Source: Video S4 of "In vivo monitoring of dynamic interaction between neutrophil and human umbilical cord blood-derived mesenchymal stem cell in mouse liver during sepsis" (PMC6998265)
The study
The authors inject human umbilical cord blood-derived mesenchymal stem cells (hUCB-MSCs) into the tail vein of mice, induce a sepsis model with lipopolysaccharide (LPS), and use two-photon microscopy in the liver of living, anaesthetised mice to watch neutrophils and the injected cells.

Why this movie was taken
It is the hUCB-MSC-only condition, without LPS, one of four conditions filmed (control, LPS only, hUCB-MSCs + LPS, hUCB-MSCs only). The mouse is LysM-GFP+/-. Green is the endogenous GFP signal, which the authors use for neutrophils; red is CellTracker CMTPX, loaded into the hUCB-MSCs before injection. The paper does not say what the objects of different size and shape within each colour are. Imaging was done about 30 h after cell injection. Single panel; one frame every 60 s, printed clock 00:00:00 to 00:36:00 (h:min:s). Stacks had 1 µm steps at a depth of 40 µm. Scale bar 30 µm.

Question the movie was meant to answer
When human cells are present without LPS, how many neutrophils are in the liver, and how do they behave around those cells?

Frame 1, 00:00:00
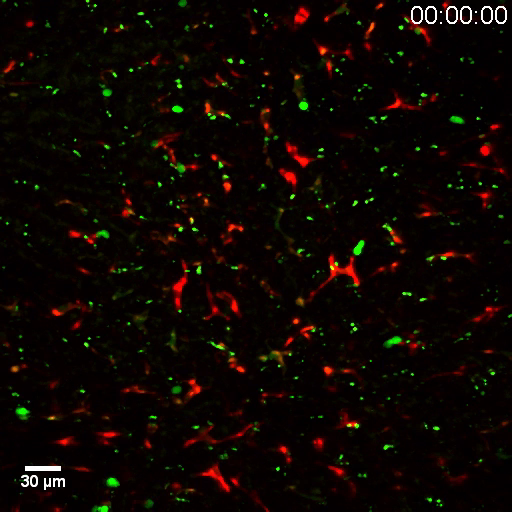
We are inside the living liver, where blood percolates through sinusoids between plates of unlabelled, dark hepatocytes. In the unstimulated liver, neutrophils typically pass through or pause briefly, while resident Kupffer cells clear particles and dying cells from the blood; LPS would make neutrophils lodge in large numbers. Here there is no LPS, so the movie probes whether human cells alone, about 30 h after injection, recruit or hold neutrophils.

At the start, neutrophils look sparse: roughly fourteen bright GFP bodies about 8-12 µm across, the size expected for these cells, lie scattered without clusters. Most are rounded, but a few are elongated, perhaps crawling or squeezed by a sinusoid. One lies beside an arm of a large branched CMTPX-positive cell, and a few others sit close to CMTPX signal; a single frame cannot separate contact from chance passage. The many GFP-channel specks, only 2-4 µm wide, are too small for whole neutrophils and may be autofluorescent granules or cell fragments.

CMTPX marks many bodies, from small pieces to branched forms tens of micrometres long. Some may be hUCB-MSCs spread along sinusoids, but Kupffer cells that took up dye or debris would look similar. Dim bodies carrying both signals fit that alternative, since LysM is also active in macrophages.

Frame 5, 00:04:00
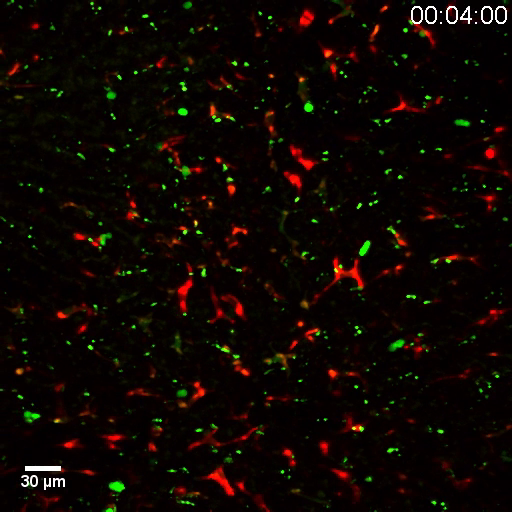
The neutrophils mostly stay put over these four minutes, and no new ones visibly settle. Nearly all cells shift together by about 4 µm, which is tissue motion rather than migration. Against that shared shift, the rounded neutrophils barely move, while a few others remodel. The hook-shaped neutrophil beside a CMTPX-positive body lengthens from about 12 to 16 µm and lays a new limb along that body; this could be contact or two cells overlapping in depth. Another, away from large CMTPX-positive cells, becomes lobed and advances about 4–5 µm. Both are probably extending actin-driven protrusions along the sinusoid wall without sustained crawling. Since this occurs near and away from labelled cells, it does not yet suggest attraction. A third neutrophil rests in the angle between two arms of a branched CMTPX-positive cell and stays there.

The elongated neutrophil beside the large branched cell stays near the arm's tip without wrapping around it. The CMTPX-positive cells keep their arms, as either settled hUCB-MSCs or sessile Kupffer cells would. Most small GFP-channel specks also hold position, which argues against free-flowing fragments and favours material held within resident cells, possibly autofluorescent granules. Cells carried rapidly by blood could be missed between one-minute frames.

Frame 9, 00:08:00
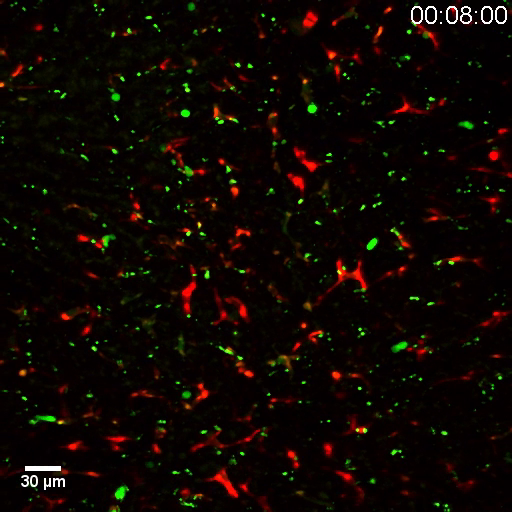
A minority of neutrophils are now crawling slowly in the sinusoids, while most remain parked. The tissue drifts again by about 3 µm. Beyond that drift, the lobed neutrophil noted earlier stretches over successive minutes to roughly 20 µm, and its body advances about 7 µm. This is probably actin-driven protrusion along a narrow vessel. Its front comes within about 3 µm of a small body carrying both signals, which could be a target or simply something on its path.

The elongated neutrophil beside the large branched cell does the opposite: it shortens and moves about 6 µm away from the arm's tip, so their proximity was not stable attachment. A third, away from large CMTPX-positive cells, shifts about 4 µm while elongating. The hook-shaped neutrophil keeps its new limb along the CMTPX-positive body without leaving.

With one cell approaching, one departing and no added neutrophils, the behaviour looks like patrolling at about 1–2 µm/min rather than recruitment. The CMTPX-positive cells keep their shapes.

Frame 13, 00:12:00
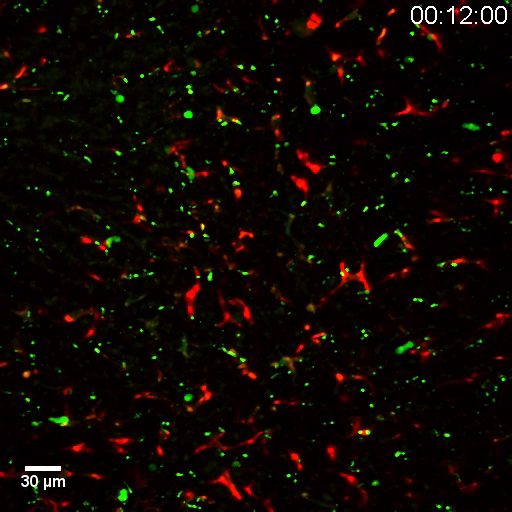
Two neutrophils are now crawling steadily and most of the others stay parked, so the patrolling pattern continues. The tissue has drifted another 3 µm or so. Allowing for that, the neutrophil that had left the branched cell's arm keeps going the same way for about 6 µm, lengthening into a smooth rod as it goes, probably moulded by a narrow sinusoid. Its path leads toward another, smaller CMTPX-positive body, but it has not reached it.

The neutrophil that had stretched to about 20 µm now draws up its rear, and its body advances about 10 µm, ending compact against the small dual-signal body. This fits a crawling cycle in which the front extends and myosin-driven contraction brings up the rear. A speck stays behind, either cell material or a separate granule the cell had overlapped. Whether the cell stops at this body or passes it will help separate adhesion from chance contact.

The hook-shaped neutrophil stays beside its CMTPX-positive neighbour, no neutrophils gather, and the CMTPX-positive cells remain sessile.

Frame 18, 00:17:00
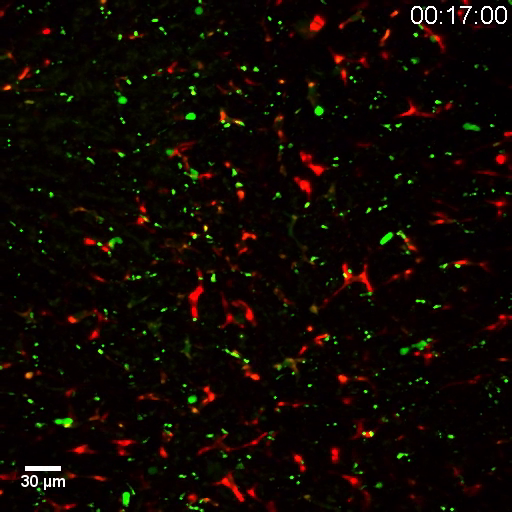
Crawling slows in two neutrophils while a pair of touching neutrophils probably begins to part, so the population still patrols without gathering. After about 3 µm of tissue drift is removed, the rod-shaped neutrophil advances only about 4 µm, still toward the smaller CMTPX-positive body but not reaching it. The neutrophil that had contracted against the dual-signal body stays there and becomes lobed without net advance; this five-minute pause favours brief adhesion, though a narrow vessel could also stall it.

The clearest change comes in an elongated GFP body beside a CMTPX-positive cluster. One end holds still while the other moves on about 8 µm, mostly after 00:14:00, until the whole spans roughly 27 µm. The GFP bridge between the ends thins steadily and by 00:17:00 has fallen to about a fifth of their brightness. This is probably two neutrophils that had been lying against each other, one of which now crawls off, although a single cell stretching or shedding a fragment is not excluded. The mover runs alongside the cluster, so attraction and a shared vessel path remain equally plausible.

The hook-shaped neutrophil and CMTPX-positive cells remain settled.

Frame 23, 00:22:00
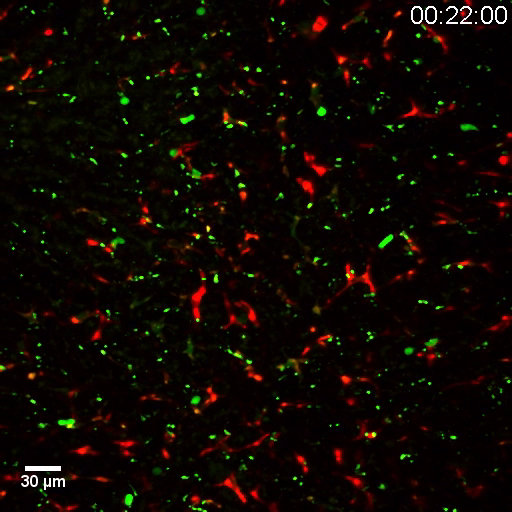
Patrolling continues as individual stops and starts, with no gathering of neutrophils. After about 2.5 µm of tissue drift is removed, the separating pair parts completely by 00:18:00: the rounded neutrophil stays put and the longer one moves on about 6 µm beside the CMTPX-positive cluster. Both keep a similar size and stable outline, which favours two whole cells over a cell and its fragment.

Another neutrophil, previously rounded, starts to elongate at about 00:18:00, reaches about 14 µm by 00:21:00 and shifts about 6 µm; probably it has polarised and begun crawling, although it has no labelled cell beside it. The rod-shaped neutrophil slips back 3–4 µm, widening its gap from the smaller CMTPX-positive body, which weakens any case for attraction. The neutrophil beside the dual-signal body remains there, now about ten minutes, consistent with adhesion or a tight vessel. The hook-shaped neutrophil, the one lodged between two arms of a branched cell and the CMTPX-positive cells stay settled.

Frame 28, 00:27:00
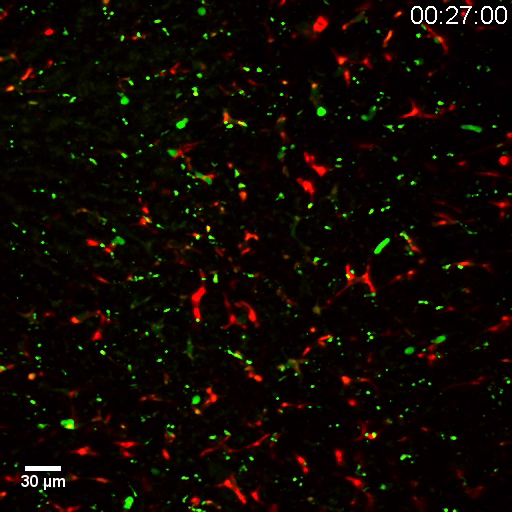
Several neutrophils crawl independently, still without a shared target, and some now loosen their hold beside CMTPX-positive cells. Tissue drift is negligible, so these displacements are the cells' own. The rod-shaped neutrophil keeps backing up about 5 µm, now toward the branched cell whose arm it had left. Its return without turning its body suggests that it has swapped front and rear within a narrow sinusoid, rather than responding steadily to either CMTPX-positive cell.

The neutrophil that has lain in the angle between two CMTPX-positive arms since the start leaves its parking place: mostly after 00:24:00 it stretches out and pushes its front across one arm. After more than 20 minutes beside that cell, this looks like crawling past it rather than settling on it. The hook-shaped neutrophil meanwhile draws in the limb it had laid along its CMTPX-positive neighbour. The recently polarised neutrophil shortens and moves another 5–6 µm, and the longer member of the former pair moves about 7 µm farther off.

One GFP body brightens and lengthens between two branched cells, probably a neutrophil entering the imaged depth. The neutrophil at the dual-signal body becomes compact but remains, now about 15 minutes. The CMTPX-positive cells stay sessile.

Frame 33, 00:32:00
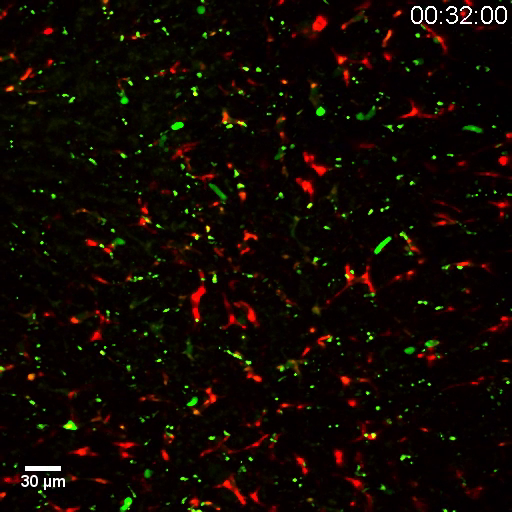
Two neutrophils that had lain beside CMTPX-positive cells since the start now leave them, so even long associations are reversible, which weakens the case for capture. The neutrophil stretched across a CMTPX-positive arm slides off it, its rear clearing by about 00:31:00, becomes a rod of about 20 µm and moves roughly 15 µm away. At about 3 µm/min, it crawls faster than the 1–2 µm/min I described earlier. It probably pushes its front along a narrow sinusoid.

A nearby neutrophil also departs from the tip of a CMTPX-positive cell, bending and stretching to about 22 µm by 00:31:00 and ending about 14 µm away. Its GFP signal dims as it stretches, probably because the cell is thinned out and partly leaves the imaged depth rather than because it dies.

The neutrophil at the dual-signal body does the opposite and slides over that body. The longer member of the former pair turns back about 7 µm toward its rounded partner, beside the CMTPX-positive cluster. The rod-shaped neutrophil near the large branched cell lengthens slightly but stalls. Tissue drift is negligible, CMTPX-positive cells stay sessile, and no neutrophil cluster forms.

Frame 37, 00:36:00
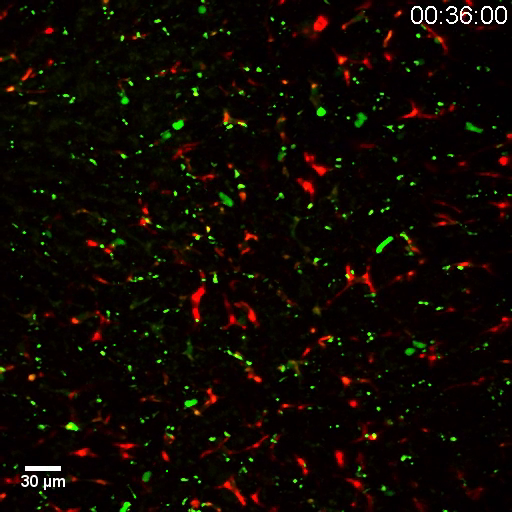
Neutrophils are still crawling individually along the sinusoids and do not gather around the CMTPX-positive cells. The fast neutrophil that had left a CMTPX-positive process shortens from about 21 to 15 µm and thickens, mostly in the first two minutes. It advances about 8 µm in total, close to a small CMTPX-positive body without settling on it. Its rear is probably contracting, perhaps where the vessel widens. The other departed neutrophil also draws up, from a thin bent shape to a rounded, brighter body. It comes to rest about 4 µm from the recently polarised neutrophil, away from the labelled cells; two neutrophils meeting in one vessel need no attractant.

The longer member of the former pair returns about 10 µm, at a fairly steady pace, until it nearly touches its rounded partner. The curved neutrophil that had entered the field between two branched cells pulls in its rear and becomes compact and lobed. A previously rounded neutrophil beside a branched cell elongates to about 13 µm. The rod near the large branched cell remains stalled, and the GFP body on the dual-signal body shrinks.

Over 36 minutes, this field shows sparse patrolling and reversible encounters, with no visible recruitment. The sessile CMTPX-positive cells could still be hUCB-MSCs or macrophages holding their dye.

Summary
Neutrophils patrol the unstimulated liver by crawling through sinusoids, probably pushing an actin-rich front forward and contracting the rear, while most others stay parked. Early on (00:00–00:08) most held still. One neutrophil stretched to about 20 µm and by 00:12 had contracted against a small dual-signal body, where GFP remained to the end. Another left an arm of the large branched CMTPX-positive cell by 00:08, moved away until 00:17, then backed up along its path by 00:27 and stalled. What first looked like one long neutrophil parted into two by 00:18; they separated, then nearly met again by 00:36. Two neutrophils lay beside CMTPX-positive cells from the start for about 27 minutes, then left by 00:32, one crossing a CMTPX-positive arm on its way at about 3 µm/min. A third laid a limb along a CMTPX-positive body by 00:04 and drew it in by 00:27. CMTPX-positive cells kept their positions and arms throughout, as spread hUCB-MSCs or Kupffer cells holding dye would. Shared tissue drift, mostly before 00:22, was not migration.

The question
The movie answers partly. Neutrophils are sparse: about fourteen bodies of neutrophil size at 00:00 and about seventeen at 00:36, in a field roughly 430 µm wide. The rise comes from the pair resolving and from cells appearing in the imaged depth, not from a gathering. At one size threshold, the study's LPS-only movie holds roughly 90–100 GFP bodies in a similar field and its cell-free control roughly 20, against 12–20 here; display settings differ, so this is only a rough comparison. Most neutrophils stay parked, some crawl at about 1–4 µm/min, and none swarm. Some stay beside CMTPX-positive cells for close to half an hour, so adhesion is possible, but departures at 00:00–00:08 and 00:27–00:32 show it is reversible. Overlap could also be two cells at different depths, and CMTPX does not prove human identity.

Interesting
First, many CMTPX-positive cells are branched, sessile and widely scattered, and some dim bodies carry both signals (00:00–00:36). They could be Kupffer or other resident cells that took up dye. In mice given MSCs by tail vein, cell label had moved mainly to the liver by 24 h, yet viable cells were recovered only from the lung [PMC3458305]; in LysM-GFP liver, dim GFP cells include macrophages and monocytes [PMC7527534]. I am moderately confident for the dual-signal bodies, less for the others. The stationary small specks also occur in the cell-free control, so they need not be debris of injected cells. Staining for F4/80 or CLEC4F alongside a human nuclear antigen would test the cells' identity.

Second, the rod-shaped neutrophil reversed without turning (00:17–00:27). It may have swapped front and rear in a narrow sinusoid, although passive displacement is possible; confidence is moderate. Labelling the vessel lumen and imaging an actin reporter would distinguish these.

Third, the neutrophil at the dual-signal body slides over it and shrinks from about 83 to 60 µm² between 00:27 and 00:36, losing about a quarter of its GFP signal. A macrophage could be engulfing it, but the hook-shaped neutrophil dims by about a third over the same minutes, so movement out of the imaged depth is at least as plausible; confidence is low. Three-dimensional imaging with a macrophage label and annexin V would help.

